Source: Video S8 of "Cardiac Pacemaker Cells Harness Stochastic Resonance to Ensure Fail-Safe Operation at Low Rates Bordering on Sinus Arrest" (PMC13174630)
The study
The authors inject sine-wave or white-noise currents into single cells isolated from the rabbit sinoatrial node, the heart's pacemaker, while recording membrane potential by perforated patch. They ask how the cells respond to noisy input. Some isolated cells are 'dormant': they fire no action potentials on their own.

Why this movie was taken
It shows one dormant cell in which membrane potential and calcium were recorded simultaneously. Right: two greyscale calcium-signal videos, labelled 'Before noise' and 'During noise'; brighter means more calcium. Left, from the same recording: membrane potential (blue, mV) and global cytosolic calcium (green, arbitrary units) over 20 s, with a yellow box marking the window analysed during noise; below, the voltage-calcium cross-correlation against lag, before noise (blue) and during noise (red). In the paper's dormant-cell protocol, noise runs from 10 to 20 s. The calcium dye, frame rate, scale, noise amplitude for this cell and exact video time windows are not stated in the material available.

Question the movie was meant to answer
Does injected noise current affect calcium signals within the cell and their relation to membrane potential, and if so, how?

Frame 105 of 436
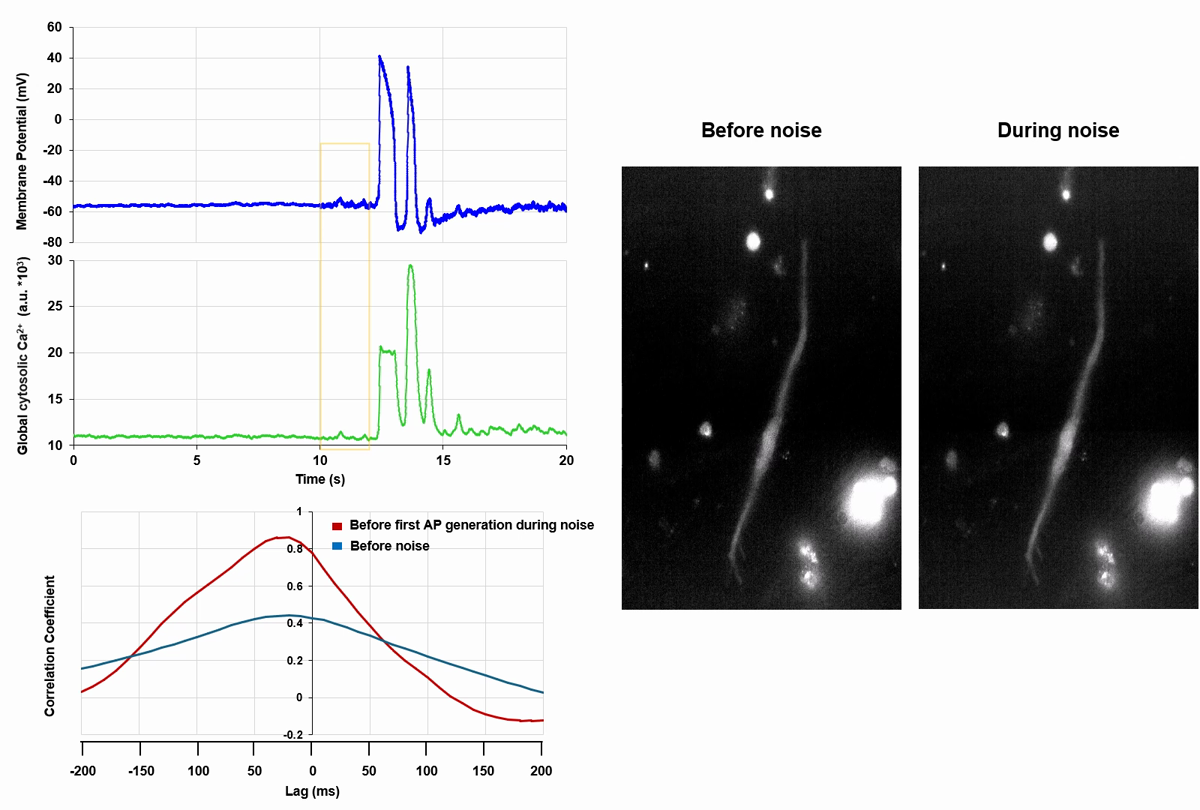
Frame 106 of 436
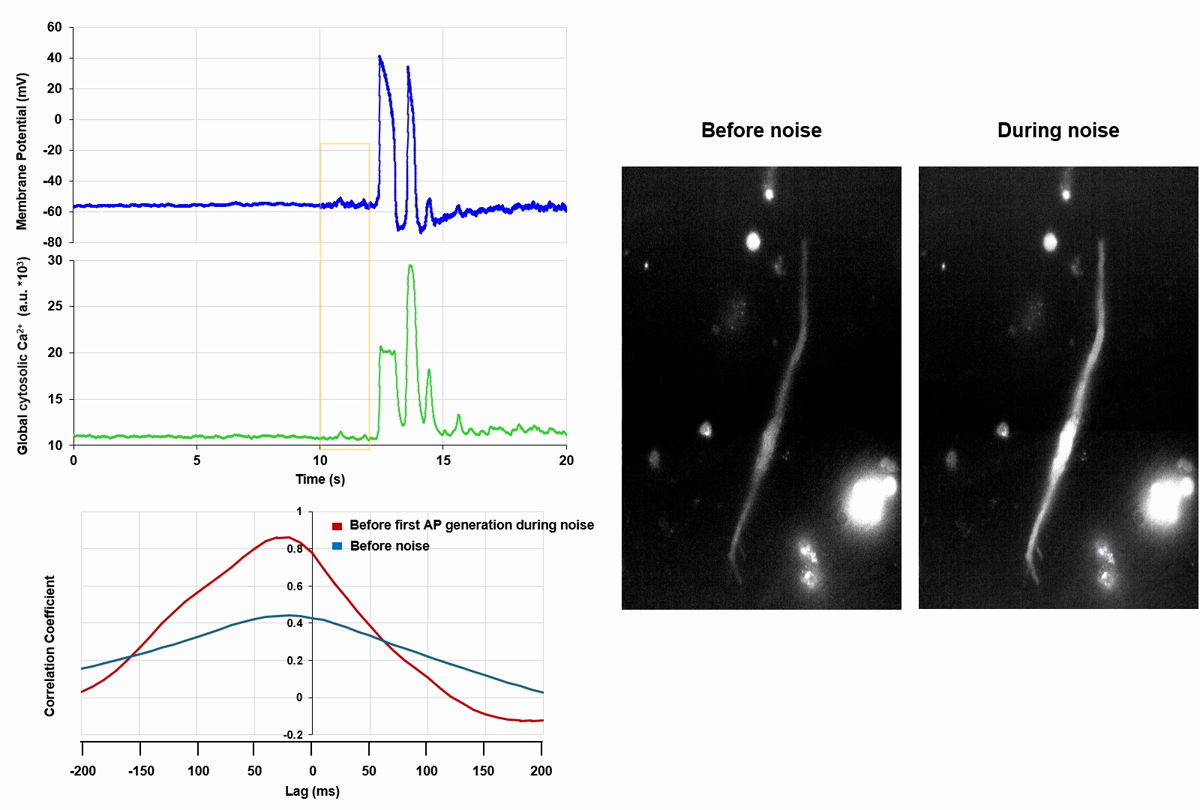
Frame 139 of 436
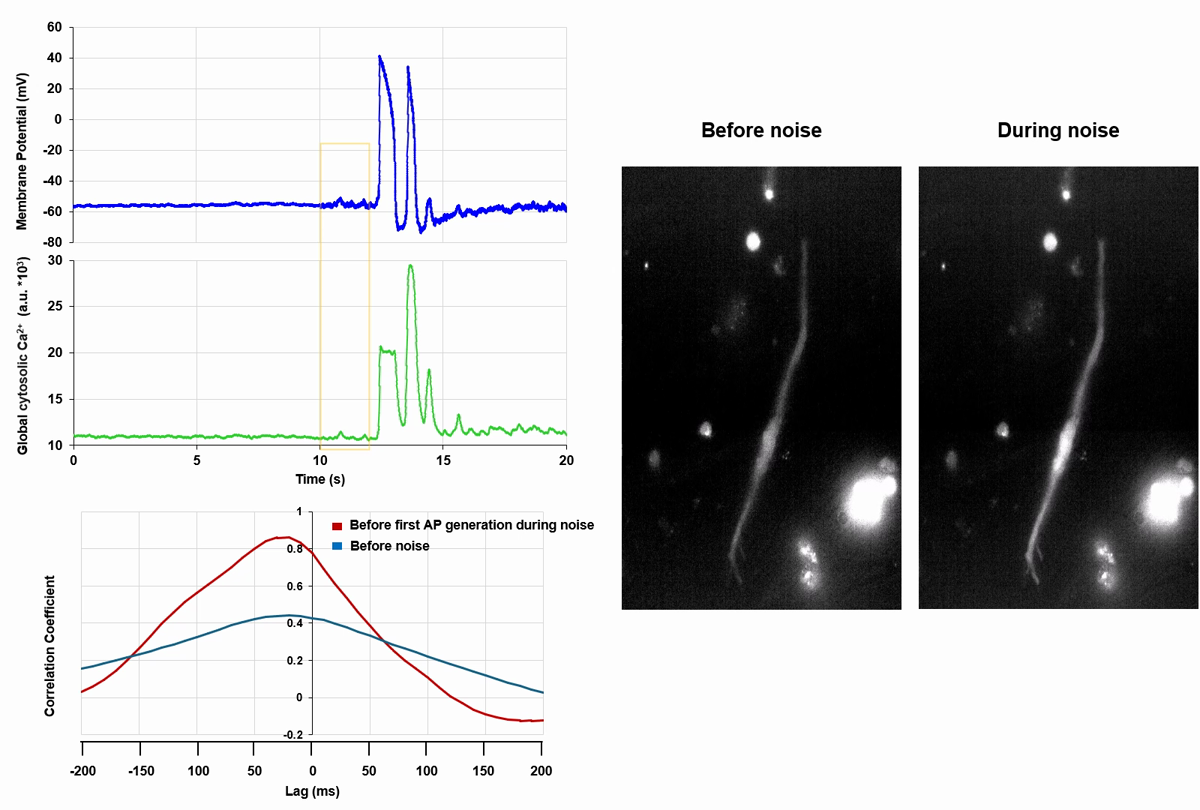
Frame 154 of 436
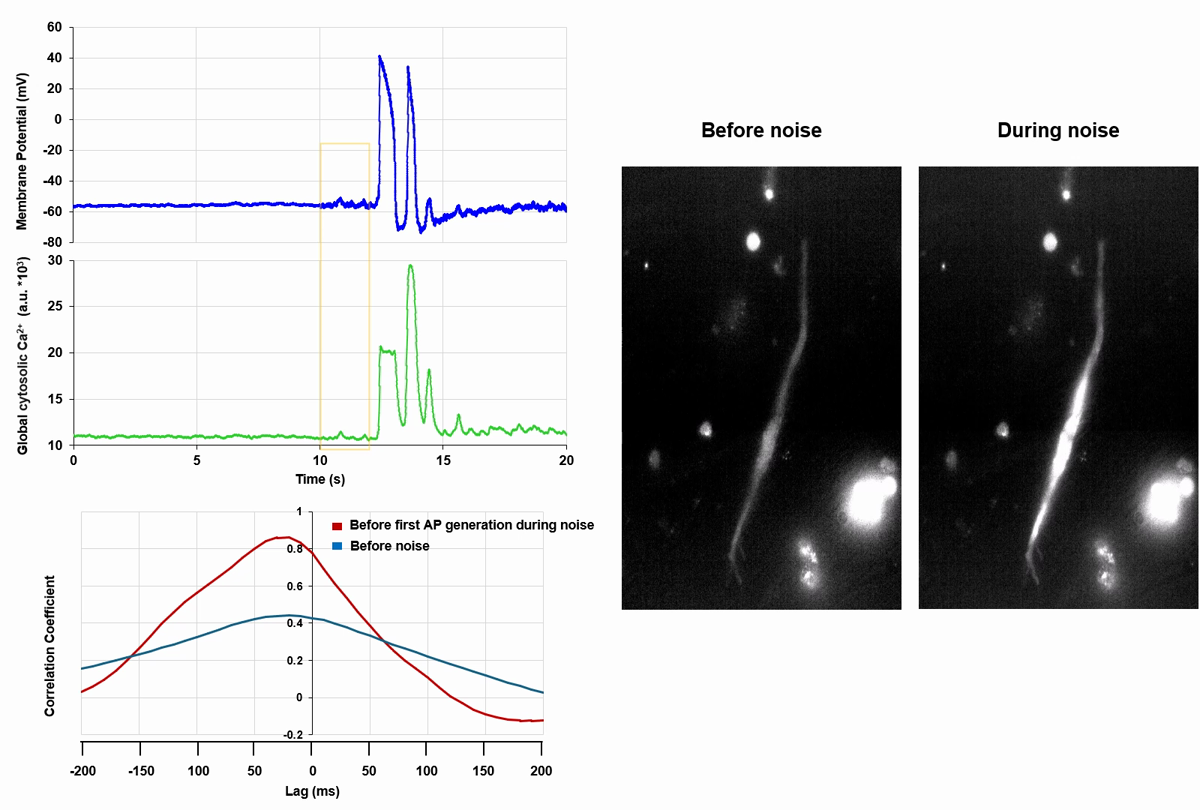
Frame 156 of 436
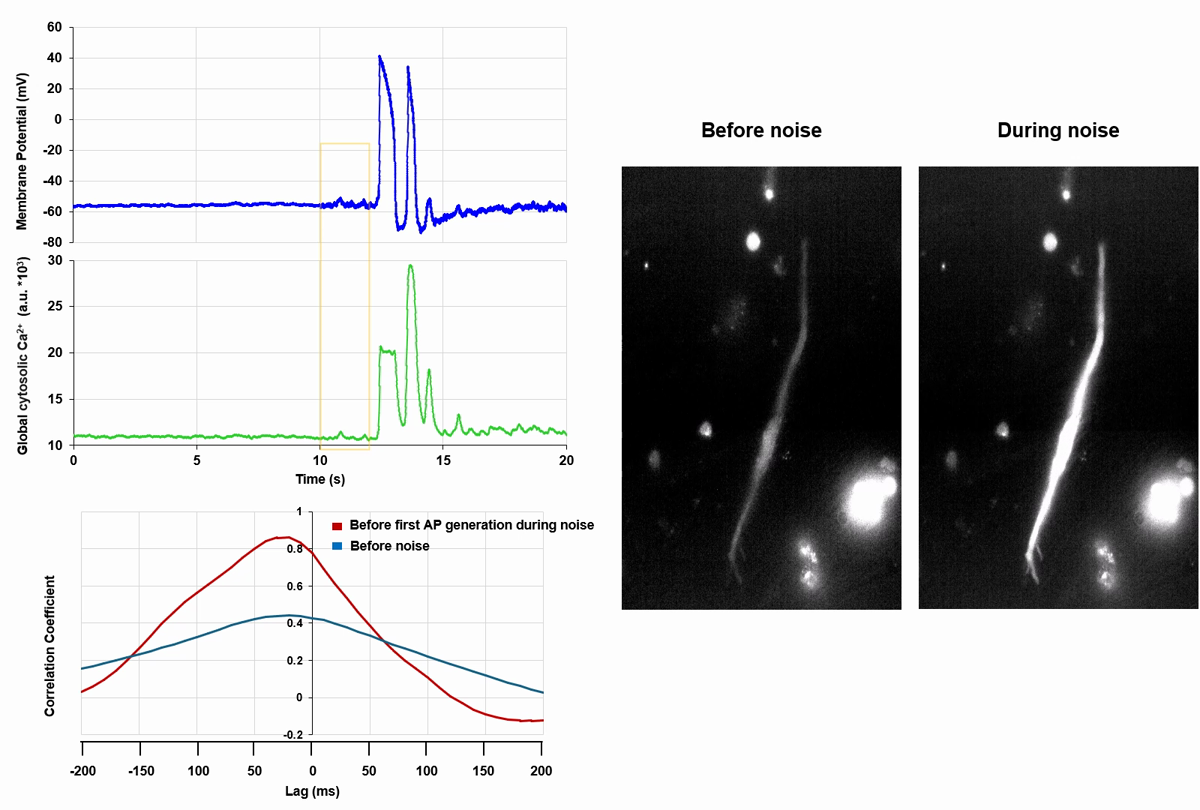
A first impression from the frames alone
The two beats start differently: the first cell-wide with voltage, the second from local calcium release at about -70 mV. The first transient rises along the whole cell almost at once, with voltage at about -51 mV and only a faint broad foot. About 1.1 s later the second begins as separate bright sites (frames 147-154) while the membrane is still strongly negative, then the rest follows within two frames. If the match to the trace holds, noise current may start one membrane-driven beat that loads the reticulum, and the calcium clock then helps make the next. That would be a brief switch of mechanism in a dormant cell, beyond simple threshold crossing. Injected noise could still have triggered the second upstroke.

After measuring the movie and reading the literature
A silent pacemaker cell's two beats start differently
In the one silent rabbit pacemaker cell filmed, noisy current woke two beats: calcium rose almost everywhere at once in the first, but separate calcium flares came about a tenth of a second before the second, while the membrane was still strongly negative; why this happens is untested.

The deciding tests could not be run: the injected current is not shown, noise was not stopped after the first beat, and nothing was blocked. What follows is one cell, so cause is untested.

The pixels support the reader's description. In the first beat, all 31 stretches of the cell cross the same calcium threshold within frames 105-106. In the second, the same test spans frames 148-156: the lower body lights first, then a spot in the upper process, then one in the lower process, and finally the ends. Difference images show three separate spots.

Timing could be anchored because whole-cell brightness matches the plotted calcium trace over the 10 s of noise. The first two sites appear at about 13.38 and 13.42 s, with voltage about -70 to -66 mV; the upstroke comes about 0.1 s later. The drawing resolves only 40-80 ms, so "-70 mV" holds for the first sites, not the third.

A third event, which the reader did not use, helps most. At about 14.23 s one body site spreads over roughly half the cell and stops, while the membrane climbs about 20 mV, to about -51 mV, without firing. In noise before the first beat, voltage had stayed between -58.5 and -50 mV. A confined wave with a large depolarisation suggests, by inference, calcium driving voltage through sodium-calcium exchange, as in a delayed afterdepolarisation. Discrete releases continue afterwards; before the first beat my index of local activity did not exceed the no-noise level.

My reading is that noise fires a mostly membrane-led first beat, whose long plateau loads the store; local release then helps ignite the second beat and fails on the third. Several measurements weaken this. The first beat's foot is uneven and body-weighted, and does not match the beat's own pattern, so a local start too fast for the video is about as likely as not. Voltage creeps up as the second beat's sites appear, so noise or hyperpolarisation-activated currents may have helped. Loading is inferred only from larger later transients.

The source paper analyses the period before the first beat. Among four other published dormant-cell traces, two show calcium bumps without a beat after the first one (Fig 7C, S8B), S8A shows no second beat and S8C is uninformative. No other movie tests it.

The ingredients are known. Local releases help ignite beats in firing rabbit cells, and failed escalation gives missed beats in dormant cells awakened by cAMP. What I did not find in print is the change of initiation between consecutive noise-awakened beats. It is a new case of a known kind. Stopping noise right after beat one is the decisive test.

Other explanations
1. Noise current alone triggered beat 2; local release incidental. For: current not plotted, and noise may add to release. Against: event 3 depolarises 20 mV with a confined wave, beyond the earlier noise excursions, though the cell was then hyperpolarised and the two periods are not strictly comparable. As sole cause, 12%.

2. Membrane pacemaking after hyperpolarisation (funny current, potassium-current decay, T-type calcium current) drove the upstroke and recruited release. For: undershoot to about -72 mV and the early voltage creep. Against: a nearly shared voltage should not open sites in sequence over 5 frames near -70 mV. As main driver, 18%; as a contributor, likely.

3. Both beats began locally, beat 1 too fast or too synchronous to resolve. For: foot uneven (CV 0.31-0.62) and unlike the beat's own pattern (r -0.08 to 0.33); about 34 distinct frames/s shown against 100 frames/s recorded. Against: by frame 105 the foot is in all bins, unlike beat 2's separate spots. About 45-50%.

4. Movement or focus. Contraction shifts the upper end after frame 156, but sites at frames 148-153 appear before visible shortening. Under 3%.

5. Display saturation or repeated frames. Saturated pixels 0% at frame 150 and 7% at 154; repeats coarsen timing but do not create the order. Under 3%.

6. Dye or light injury causing late waves. Cannot be excluded; 10%. Phototoxicity after about 12 s of light in the worst case is described for rabbit cells in PMC3695077.

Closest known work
NEAREST: PMC8063038 (opened): dormant guinea-pig pacemaker cells waking under beta-adrenergic stimulation or cAMP; the summed local-release signal peaks just before the upstroke, and failed beats follow failed escalation. Same: local release igniting beats, and failed ignition, in once-dormant cells with simultaneous voltage and 2D calcium. Left as new: the contrast between the first and second beat, and awakening by current noise.
PMC3695077 (opened): firing rabbit cells; an AP empties the store, which refills and gives partly synchronised local releases that help start the next AP. Same mechanism and species; differs in steady firing.
PMC3836769 (opened): mice lacking the atrial exchanger keep local releases but lose pacemaking; supports the exchanger link. Against the loading idea by analogy: conditioning pulses produced no calcium waves in those knockout cells.
PMC5612473 (search result only): local diastolic releases in guinea-pig cells.
PMC8997967 (search result only): Cav1.3 needed to awaken dormant mouse cells.
PMC13174630: source.

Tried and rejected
Display saturation, repeated frames and movement were checked and do not explain the order. I tested whether beat 1 also began at separate spots: its foot is broad but body-weighted and unlike the beat's own pattern, so a fast local start is not excluded. I looked for a rise in local activity during noise before beat 1 and found none, with the same measure clearly detecting later releases. Sub-40 ms ordering of voltage and calcium was abandoned because the drawn trace cannot support it. Calibrating video brightness to plotted calcium left 0.41 x10^3 units rms error, so it was not used for fine timing. Searches for an earlier first-versus-second-beat report found none, but coverage is limited to PubMed Central.

